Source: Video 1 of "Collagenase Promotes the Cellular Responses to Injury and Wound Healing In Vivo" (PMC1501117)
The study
The authors test whether bacterial collagenase, applied to the extracellular matrix beforehand or added to the medium, with or without the growth factor HbEGF, affects proliferation and migration of cultured human keratinocytes. They also test collagenase on skin wounds in miniature pigs.

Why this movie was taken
It is the untreated control for the motility assay. Normal human epidermal keratinocytes (NHEK) were plated at confluence on a glass coverslip coated with matrix laid down by capillary endothelial cells, not digested with enzyme, and left to attach overnight. The monolayer was then scratched with a fire-polished Pasteur pipette to make a narrow cell-free wound and followed by time-lapse. Single greyscale transmitted-light view, with no fluorescent marker; the cell-free strip is the wound. A companion movie shows cells with collagenase-treated matrix, and collagenase and HbEGF in the medium. Frame interval, total duration and scale are not given for the movie, and no clock or scale bar is seen in the frames supplied.

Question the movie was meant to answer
How do keratinocytes at the wound edge and further back behave after a scratch on untreated matrix, and how does the cell-free area change, if at all?

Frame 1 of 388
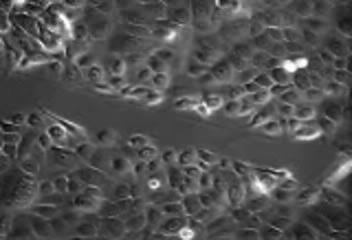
The keratinocytes form a near-confluent epidermal sheet on matrix laid down by endothelial cells, and the scratch has just left two free margins facing each other across a bare strip. In an intact sheet, neighbours hold each other through desmosomes and cadherin junctions and grip the matrix through integrins. Losing contact on one side normally prompts edge cells to polarise, extend actin-driven lamellipodia and crawl, pulling followers through those junctions. This control asks how far they get when no collagenase has altered the matrix and no HbEGF is added to drive EGF receptor signalling.

At this moment the sheet looks freshly injured and not yet clearly migrating. Many margin cells are compact and refractile, as expected of cells recoiling or partly lifted by the pipette, and the strip is open along its whole length. A few cells at the lower margin are flatter, with faint thin skirts around the nucleus, possibly early lamellae; one still frame cannot show whether they are advancing. Behind the edge, small cobblestone cells mix with broad, flat ones, which may be more differentiated. The crumpled patch at the upper margin is probably sheet torn and folded by the scratch, and the bright round cells could be dying, loosely attached or mitotic.

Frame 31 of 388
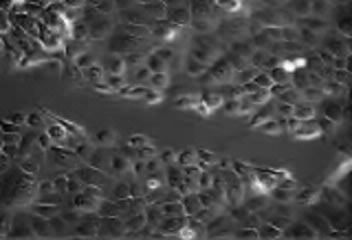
The wound-edge keratinocytes are still holding their ground: neither margin has measurably advanced or drawn back, and the bare strip keeps its width along its whole length. Elastic recoil after losing neighbours usually takes seconds to minutes, so the lack of further retraction suggests that it ended before recording began and that the edge cells remain anchored to the matrix.

The lower-margin cells with thin skirts have not moved forward, so those skirts are so far just spread cytoplasm, not demonstrated leading lamellae. A few upper-margin cells look slightly less refractile, which could mean early flattening, but the change is too close to a small drift in focus or brightness to count. Cells behind the edge keep their neighbours, with no flow toward the gap. The recording holds each time-lapse image for about fifteen frames, so only one real time step has passed. This could be the lag in which keratinocytes typically reorganise actin and adhesions before crawling, or simply a short interval.

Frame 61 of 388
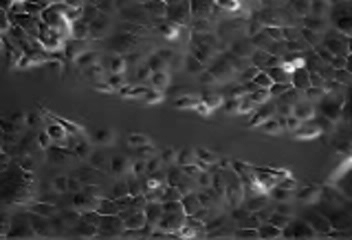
The wound-edge keratinocytes remain stationary: both margins keep their outlines, the facing cells are no closer, and no lamella has extended onto the bare matrix. The upper-margin cells still have thick, refractile rims, so the slight flattening suspected earlier has not developed into spreading. They may still be in a lag before migration, or the untreated matrix may give them too little stimulus to move.

The sheet changes more behind the edge. At the first of two time steps, polygonal borders between cells become bright outlines both behind the upper margin and deep in the lower sheet, and they remain at the second while the image darkens. The cells keep their neighbours, so they are not streaming toward the wound. Tighter junctions or thicker cell edges could raise border contrast, but nuclei soften nearby as the borders sharpen, so a focus shift toward the upper cell surfaces could explain much of it. Junction remodelling is therefore only a guess.

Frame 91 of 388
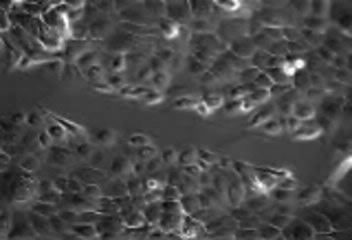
The wound-edge keratinocytes are still not migrating, but one group changes state without advancing. On the wound side of the bright pair, part of an upper-margin cluster becomes much more refractile at the first time step and stays so, as expected of a cell that rounds or pulls in its edges. The other upper-margin cells and the flatter lower-margin cells keep their positions, and the strip has not narrowed. A faint line on the bare matrix near the upper margin does not grow, so it is not convincing evidence of a lamella. The standstill fits weak stimulation on undigested matrix or a long lag.

Behind the edge, cells keep their neighbours, with little flow toward the wound. The sharp borders behind the upper margin fade while borders deep in the lower sheet brighten, so one shift of focus or exposure does not explain both; local changes in cell height or junction tension probably contribute. The attached pair of bright, round cells stays in place and gains a third lobe, perhaps blebbing in dying cells. Neither cell flattens back into the sheet, so completed division is not shown.

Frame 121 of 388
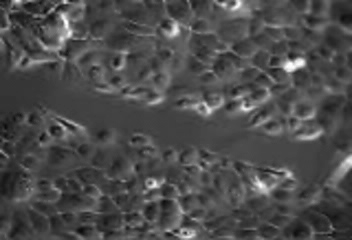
The keratinocytes behind the wound are now reshaping while those at its edge stay fixed. Both margins keep the same outlines and no lamella reaches onto the bare strip. Deep in the lower sheet, by contrast, borders gradually redraw: a broad cell among the crowded ones becomes smoother and more clearly outlined as the bright ridge beside it fades, and some polygonal outlines behind the upper margin also shift. Margin cells look the same throughout, so focus alone is an unlikely cause. Interior cells are probably adjusting actomyosin tension and junctions locally, with no net flow toward the gap. That weakens the idea of a generally inactive culture and suggests that the block lies at the edge, through pipette damage or poor adhesion or stimulation on intact matrix.

The bright pair changes shape and draws into a tighter doublet without flattening, which fits blebbing, dying cells better than finished division. A round cell in the lower sheet also gains a small bright lobe, possibly a bleb.

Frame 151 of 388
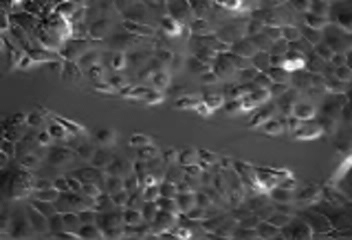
The keratinocytes behind the lower margin are beginning to move while the wound-edge cells still do not migrate. The same refractile cells line the upper margin, the flatter cells hold the lower one, and the bare matrix stays uncovered. With nearly two-fifths of the movie gone, a brief lag at the edge becomes less likely, though the unknown time interval leaves it possible.

Deep in the lower sheet, the broad cells break up into a patchwork of smaller cobblestone outlines over two time steps, so cells there are exchanging neighbours or changing the area they expose. The round cell nearby has shifted about a sixth of a cell width, partly toward the wound and partly along it, and its surroundings shift the same way. The fixed margins rule out stage drift. Cells a few rows back therefore have the adhesion and actomyosin activity to move without any visible pull from the edge.

The bright pair rounds into two smooth, similar lobes without flattening, so dying cells and stalled or unfinished division both remain possible. The round cell no longer has its small bright side body, perhaps a retracted bleb or a neighbour it has left behind.

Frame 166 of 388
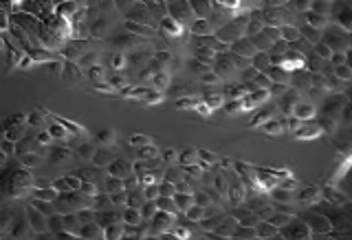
The keratinocytes behind the lower margin keep creeping while the wound-edge cells remain stalled. Both margins keep the same refractile and flatter cells, and no lamella crosses onto the bare matrix. In this one time step the round cell and the small cells around it move again by about an eighth of a cell width, partly toward the wound and partly along it toward the end beside the crumpled patch. The far end of the lower sheet, behind the bright, spiky margin cells, hardly moves, so this is a regional flow.

The moving cells form a tightly packed cobblestone sheet with closed outlines, so they travel together rather than scattering. In other epithelia, cells inside a sheet crawl on protrusions hidden beneath their neighbours (PMC8784505); that could apply here, but this view cannot show it. Edge cells that do not move cannot be towing them.

Deep in the lower sheet, a broad dark cell gains a thick bright edge next to a bright round cell, perhaps as one cell overlaps or lifts beside another. The bright pair stays as two attached lobes without spreading, so its fate remains open.

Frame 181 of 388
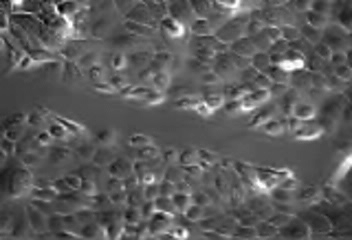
The wound-edge keratinocytes are still not migrating with the movie nearly half over, although the cells behind the lower margin continue to approach them. The same refractile cells line the upper margin, the flatter cells hold the lower one, and no lamella has crossed onto the bare matrix. Nor do the margins retreat, so the edge cells are probably anchored well enough to resist the sheet's tension. They may lack a strong enough signal to polarise and crawl, but damage from the pipette could look the same.

The round cell in the lower sheet shifts again by roughly a tenth of a cell width, mostly toward the wound, and has now moved nearly half a cell width since the start. Cells around it shift less and keep their neighbours. Borders look softer in this image, but that follows the recording more than any loosening of junctions.

The bright doublet alters slightly in outline but does not spread. The moving round cell also stays round, so it may be carried by its neighbours rather than crawling itself.

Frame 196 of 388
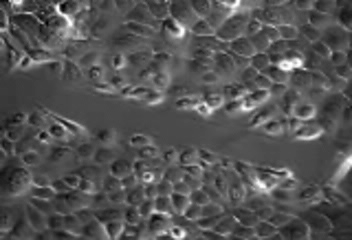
The wound-edge keratinocytes are still not migrating at the movie's halfway point, yet the sheets behind them are flowing. Neither margin advances or retreats, no lamella covers the bare matrix, and the edge cells do not lengthen toward the gap. The lower-margin cells keep the same thin skirts as at the start, so these are probably settled spread cytoplasm rather than early lamellae.

Behind the lower margin, the small cobblestone cells shift together, partly toward the wound and partly along it, and the round cell has now moved just over half a cell width. Behind the upper margin, cells begin to slide along the wound in the same direction, toward the end with the crumpled patch, with little movement toward the gap. Borders stay closed as the cells move, so junctions hold while positions change. Healthy, motile neighbours beside unmoving edge cells point to a block specific to the edge.

The round cell stays rounded with a crisp rim, and the bright doublet shows two distinct lobes. Neither respreads. Such prolonged rounding leans toward dying or loosely attached cells, but slow or arrested mitosis cannot be excluded.

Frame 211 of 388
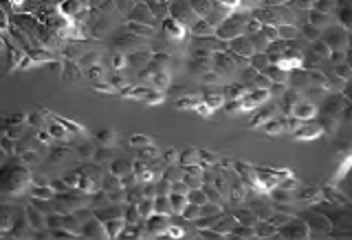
The wound-edge keratinocytes remain stalled past the halfway point while the lower sheet presses on behind them. The refractile upper-margin cells and the flatter lower-margin cells keep their positions, and no lamella reaches onto the bare matrix. The round cell moves another tenth of a cell width, and the small cells behind it drift with it.

Some of these followers are changing shape. A block of cells just behind the round cell now stands in parallel, each roughly twice as long toward the wound as it is wide. They may be stretched by movement toward the margin, or squeezed sideways by cells sliding in along the wound; both would fit the flow.

Nearer the crumpled-patch end, a small group a few rows behind the lower margin now has a dark body between very bright edges. Such strong local contrast suggests that a cell there has rounded, condensed or partly lifted; death, early mitosis or one cell overlapping another remain possible.

The bright doublet's lobes look less separate but stay joined without flattening, so neither completed division nor respreading is shown.

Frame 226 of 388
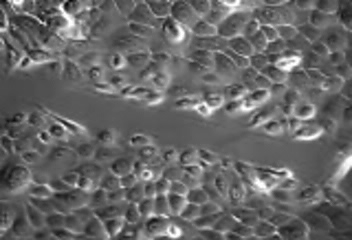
The wound-edge keratinocytes remain stalled well past the midpoint: the refractile cells along the upper margin and the flatter cells along the lower one keep their places, and the strip is not convincingly narrower. Behind the lower margin the flow continues, and the round cell has now moved about three-quarters of a cell width. Behind the upper margin, cells with continuous polygonal outlines slide along the wound rather than into it. An intact, moving sheet beside immobile margins suggests that edge cells lack the stimulus or the capacity to crawl, not that neighbours have lost cohesion.

The parallel block of elongated cells behind the round cell remains, with its long axis roughly toward the wound, so the followers are being deformed as they crowd toward the edge.

The bright doublet changes from two lobes into one irregular, elongated body with a dark cleft. Such reshaping without spreading leans toward blebbing, dying cells. The dark body with bright edges nearer the crumpled patch is still present and more clearly outlined, so that local rounding or overlap was not just blur.

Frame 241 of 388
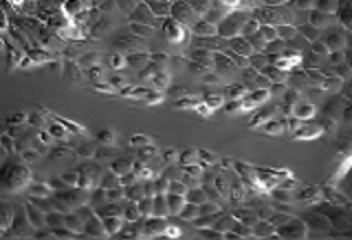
The wound-edge keratinocytes are still not migrating, with more than three-fifths of the movie gone. Both margins keep the same cells in the same places, no lamella covers the bare matrix, and even the isolated cells just ahead of the lower sheet have not spread or moved. Those cells have few neighbours to restrain them, so junctional restraint alone probably does not explain the stall; weak stimulation on undigested matrix or pipette damage fits better.

The lower sheet behind them continues toward the wound by about a twentieth of a cell width in this step, and the round cell travels with it. Its cobblestone cells keep their neighbours while moving, so the flow is collective. Cells behind the upper margin shift little in this step. Borders look softer here, which follows the recording rather than loosening junctions.

The bright doublet keeps its cleft and uneven lobes. Neither it nor the round cell flattens, leaving death or prolonged mitotic rounding possible.

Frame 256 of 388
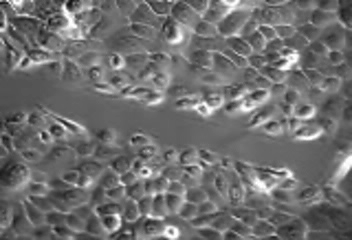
The wound-edge keratinocytes remain stalled about two-thirds of the way through: both margins keep the same cells, no lamella crosses the bare matrix, and the isolated cells ahead of the lower sheet have neither spread nor moved. The cells behind the lower margin keep closing on them. The round cell has now moved nearly a full cell width from its start, partly toward the wound, and the rows between it and the immobile edge are getting tighter to pass. Behind the upper margin, cells again slide along the wound toward the crumpled patch.

Deep in the lower sheet, a cell gains a thick, very bright edge at this time step. It may have rounded, partly lifted or been overlapped by a neighbour, as happens in dying, early mitotic or crowded cells; a still image cannot separate these.

The bright doublet is more irregular, with a dark cleft between uneven lobes. Its repeated reshaping without respreading leans modestly toward dying cells. The round cell keeps a crisp rim as it travels, which fits a loosely attached cell carried by the sheet.

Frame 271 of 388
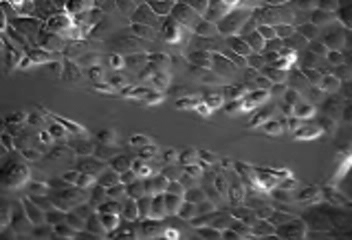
The wound-edge keratinocytes are still stalled at about 70 per cent of the movie. The same refractile cells line the upper margin, the elongated and flatter cells of the lower margin hold their outlines, and the matrix between them stays bare. The isolated cell just ahead of the lower sheet has neither spread nor moved. The edge cells therefore still show no sign of polarising, which continues to fit weak stimulation on undigested matrix or pipette damage.

The cells behind the lower margin nevertheless move again toward the wound, keeping their neighbours, and the round cell has now travelled about one cell width. Upper-sheet cells keep sliding along the wound. The whole image is darker here, so weaker borders do not mean looser junctions.

The thick bright edge on a cell deep in the lower sheet is dimmer with the rest of the image but still stands out from its surroundings, so some lasting rounding, lifting or overlap is likely. The doublet has contracted to a smaller bright body beside a dark patch. It does not respread, and death or detachment is likelier than completed division.

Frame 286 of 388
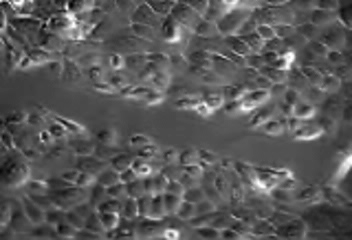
The wound-edge keratinocytes remain stalled almost three-quarters of the way through: the refractile upper-margin cells and the flatter lower-margin cells keep their places, and no lamella covers the bare matrix. The faint line near the upper margin has not advanced, so it is still not evidence of a protrusion. Nothing here separates weak stimulation on undigested matrix from pipette damage.

Behind the lower margin, the sheet moves on by about a twentieth of a cell width toward the wound, and the round cell comes closer to the unmoving edge cells. The movement is collective, with closed borders, and is unaffected by the lack of space in front. Upper-sheet cells again drift along the wound instead of toward it. An elongated lower-margin cell looks less defined along its thin end, but the image is soft there, so tail retraction cannot be claimed.

The bright doublet becomes a rounded, very bright head on a narrower base. Its continued compactness without respreading fits a dying or loosely attached pair, although prolonged mitotic rounding is not excluded.

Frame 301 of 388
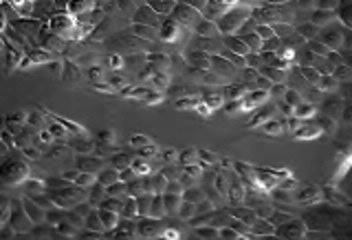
The wound-edge keratinocytes remain stalled beyond three-quarters of the movie. The same refractile and flatter cells face each other across bare matrix, and no lamella has entered it. The elongated lower-margin cell keeps its thin end in the same place, so it has not retracted.

The followers behind both margins keep moving. In the lower sheet the flow is still toward the wound, while the round cell, now close behind the edge cells, slides mainly along the wound in this step, as if deflected by them. Behind the upper margin, a continuous polygonal sheet again moves along the wound. The sheet is therefore cohesive and mobile, but its movement is not passed to the edge.

The bright doublet changes more than its surroundings: one lobe is now a smooth, bright sphere with a dark centre, while the other has shrunk to a dim remnant beside it. This fits a dying pair, with one partner fragmenting or detaching, better than division, since no equal daughters spread. Death is still only probable.

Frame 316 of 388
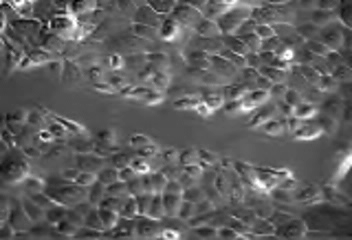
The wound-edge keratinocytes remain stalled with more than four-fifths of the movie gone. The refractile upper-margin cells and the flatter lower-margin cells keep their places, the elongated lower-margin cell holds its length, and no lamella enters the bare matrix. Followers in the lower sheet make one of their larger moves so far, toward the wound, so the edge is being approached from behind without responding.

A small round cell just behind the elongated margin cell gains a thicker, brighter rim around a dark centre. It probably has rounded up or loosened from the matrix, as early mitotic or dying cells do. In the second row behind the upper margin, another cell has become narrower and more refractile over the last several time steps. Cells next to the edge are therefore changing shape without advancing.

The bright sphere left from the doublet keeps its dark centre but looks less regular. It does not respread, so death remains likelier than completed division.

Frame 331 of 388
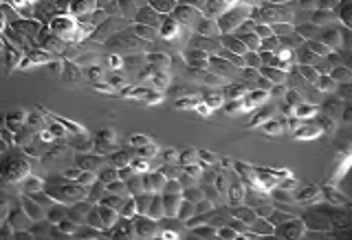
The wound-edge keratinocytes remain stalled with about 85 per cent of the movie gone. The refractile upper-margin cells and the flatter lower-margin cells keep their places, the elongated lower-margin cell neither lengthens nor swings into the gap, and the matrix stays bare.

The lower sheet makes another relatively large step toward the wound, and followers now lie directly against the immobile margin row, filling some of the hollows behind it. Rounded nuclei and closed polygonal borders show that these cells are intact and attached. Upper-sheet cells continue along the wound. This again places the block in the edge cells' drive or capacity to crawl rather than in general loss of the culture.

The small round cell behind the elongated margin cell keeps its thick bright rim, which strengthens the case for real rounding, although mitosis and death look alike here. In the crumpled patch, a large bright dome around a dark centre stands out, so cells of the torn sheet may be rearranging too. The former doublet is now a smooth, uniformly bright sphere; it still does not respread, which fits a dying or loosely attached cell better than completed division.

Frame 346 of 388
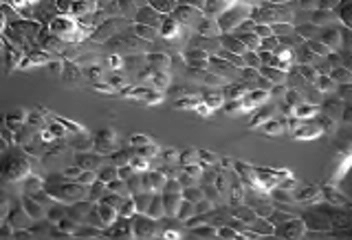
The wound-edge keratinocytes remain stalled at nearly nine-tenths of the movie. The refractile upper-margin cells and the flatter lower-margin cells keep their places, and the isolated, refractile cells near the gap do not spread onto the bare matrix. So late in the recording the edge cells still show no polarised crawling, and weak stimulation on undigested matrix remains as likely as pipette damage.

The lower sheet behind them advances again with closed borders, and the round cell, now about one and a half cell widths from its start, sits just behind the margin row. The sheet's cohesion and movement are real, but the edge cells act as a barrier to them.

The small round cell behind the elongated margin cell stays compact, with a somewhat less even bright rim, so it remains rounded. The former doublet is still a bright, compact body that does not respread. A dying or loosely attached cell still fits best.

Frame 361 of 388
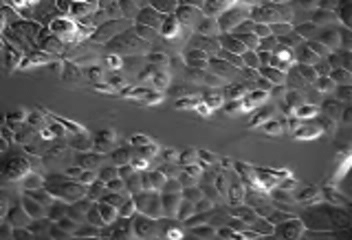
The wound-edge keratinocytes remain stalled with more than nine-tenths of the movie gone. The refractile upper-margin cells and the flatter lower-margin cells keep their places, the elongated lower-margin cell neither lengthens nor swings into the gap, and the matrix stays bare. A long lag is now a weak explanation within this recording, because cells a few rows back started moving long ago; weak stimulation on undigested matrix and pipette damage at the edge remain open.

The lower sheet moves again toward the wound, and the round cell presses closer to the margin row without passing it. Nuclei and closed polygonal borders among the followers show a cohesive sheet in collective motion. Upper-sheet cells slide further along the wound.

The former doublet remains a smooth, bright sphere, and the firmer evidence for a dying or loosely attached cell is that it never respreads. The small round cell behind the elongated margin cell also stays compact. A bright round cell deep in the lower sheet shifts slightly, perhaps carried by its neighbours.

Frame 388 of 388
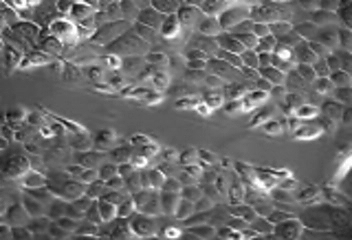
The wound-edge keratinocytes end the recording without closing the scratch, although the cells behind the lower margin have moved up against them. The refractile upper-margin cells and flatter lower-margin cells keep their places, and no lamella covers the bare matrix. In the last two time steps the round cell moves further toward the wound, ending about one and three-quarter cell widths from its start, and still does not pass the margin row. The followers remain a packed cobblestone sheet.

On undigested matrix without HbEGF, losing neighbours was therefore not enough to make these edge cells crawl visibly, even with motile cells behind them. The edge cells hardly change shape throughout, which healthy free-edge cells usually do, so pipette damage, death or very firm anchorage is a serious possibility; weak EGF receptor signalling is another. The movie measures none of these. If similarly scratched cells crawl in the companion movie, damage alone would become a poorer explanation, though matrix digestion and HbEGF would still need separating.

The former doublet and the bright round cells never respread, so death or loose attachment remains likelier than completed division.

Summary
Scratching the keratinocyte sheet removed neighbours along two margins, a cue that in many epithelia starts integrin-based crawling. Here the edge cells stayed where they were from frame 1 to 388. Neither margin advanced or retreated convincingly, no lamella covered the bare matrix, and most edge cells barely changed shape.

The cells behind them did not stay still. The file is 26 time-lapse images, each held for about fifteen frames, so every sudden change is a real time step. From about frame 121, one region of the lower sheet flows collectively toward the wound and along it. The flow begins one to two cells behind the edge and grows from about a fortieth to a fifteenth of a cell width toward the wound per image. A bright round cell rides with it for about one and three-quarter cell widths and stops behind the margin row. Some followers become long and parallel, and cells fill hollows behind the edge without passing it. The far end of the lower sheet hardly moves. The upper sheet slides along the wound in the same direction, but not into it. The fixed margins rule out stage drift.

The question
On untreated matrix, edge keratinocytes do not migrate and the cell-free area stays open: the margins shift by no more than small local bulges. Cells further back are motile, and in part of the lower sheet they move toward the wound, but they neither pass nor mobilise the edge. Without a time scale, speeds and the real length of the stall cannot be given.

The companion movie shows the contrast: with collagenase-treated matrix, and collagenase and HbEGF in the medium, the strip narrows to about a third of its mean width over 19 images, nearly closing in one half, and cells elongate. Scratching alone therefore need not stop edge cells, but the matrix, the enzyme and HbEGF change together, and damage may differ between scratches.

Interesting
1. Motile followers jam behind an immobile edge. In scratched mouse skin, basal keratinocytes also move to the wound at once, jam at its border and enter only about 20 hours later (PMC7723264). Here the edge cells may be damaged or dead, or hold the intact matrix too firmly. I am confident of the contrast, not the cause. Compare scratches with barrier-removal gaps, add a membrane-damage dye, stain vinculin and measure traction.

2. The flow does not depend on leaders pulling. Followers may crawl on hidden protrusions (PMC8784505), or be pushed by crowding. In another epithelium, followers pull on future leaders before these protrude (PMC6110746); here the approach of followers does not awaken the edge. HbEGF might supply the missing signal, since blocking it reduces migration of keratinocytes cultured with fibroblasts (PMC3401236). Track labelled nuclei with HbEGF alone, collagenase alone and an EGF receptor inhibitor.

3. The doublet becomes mainly one bright sphere by frame 301 and has not respread at frame 388. Death or extrusion is likelier than completed division, with moderate confidence. Small cells near both margins also round up in place late on. Test with caspase and histone reporters, plus confocal side views.

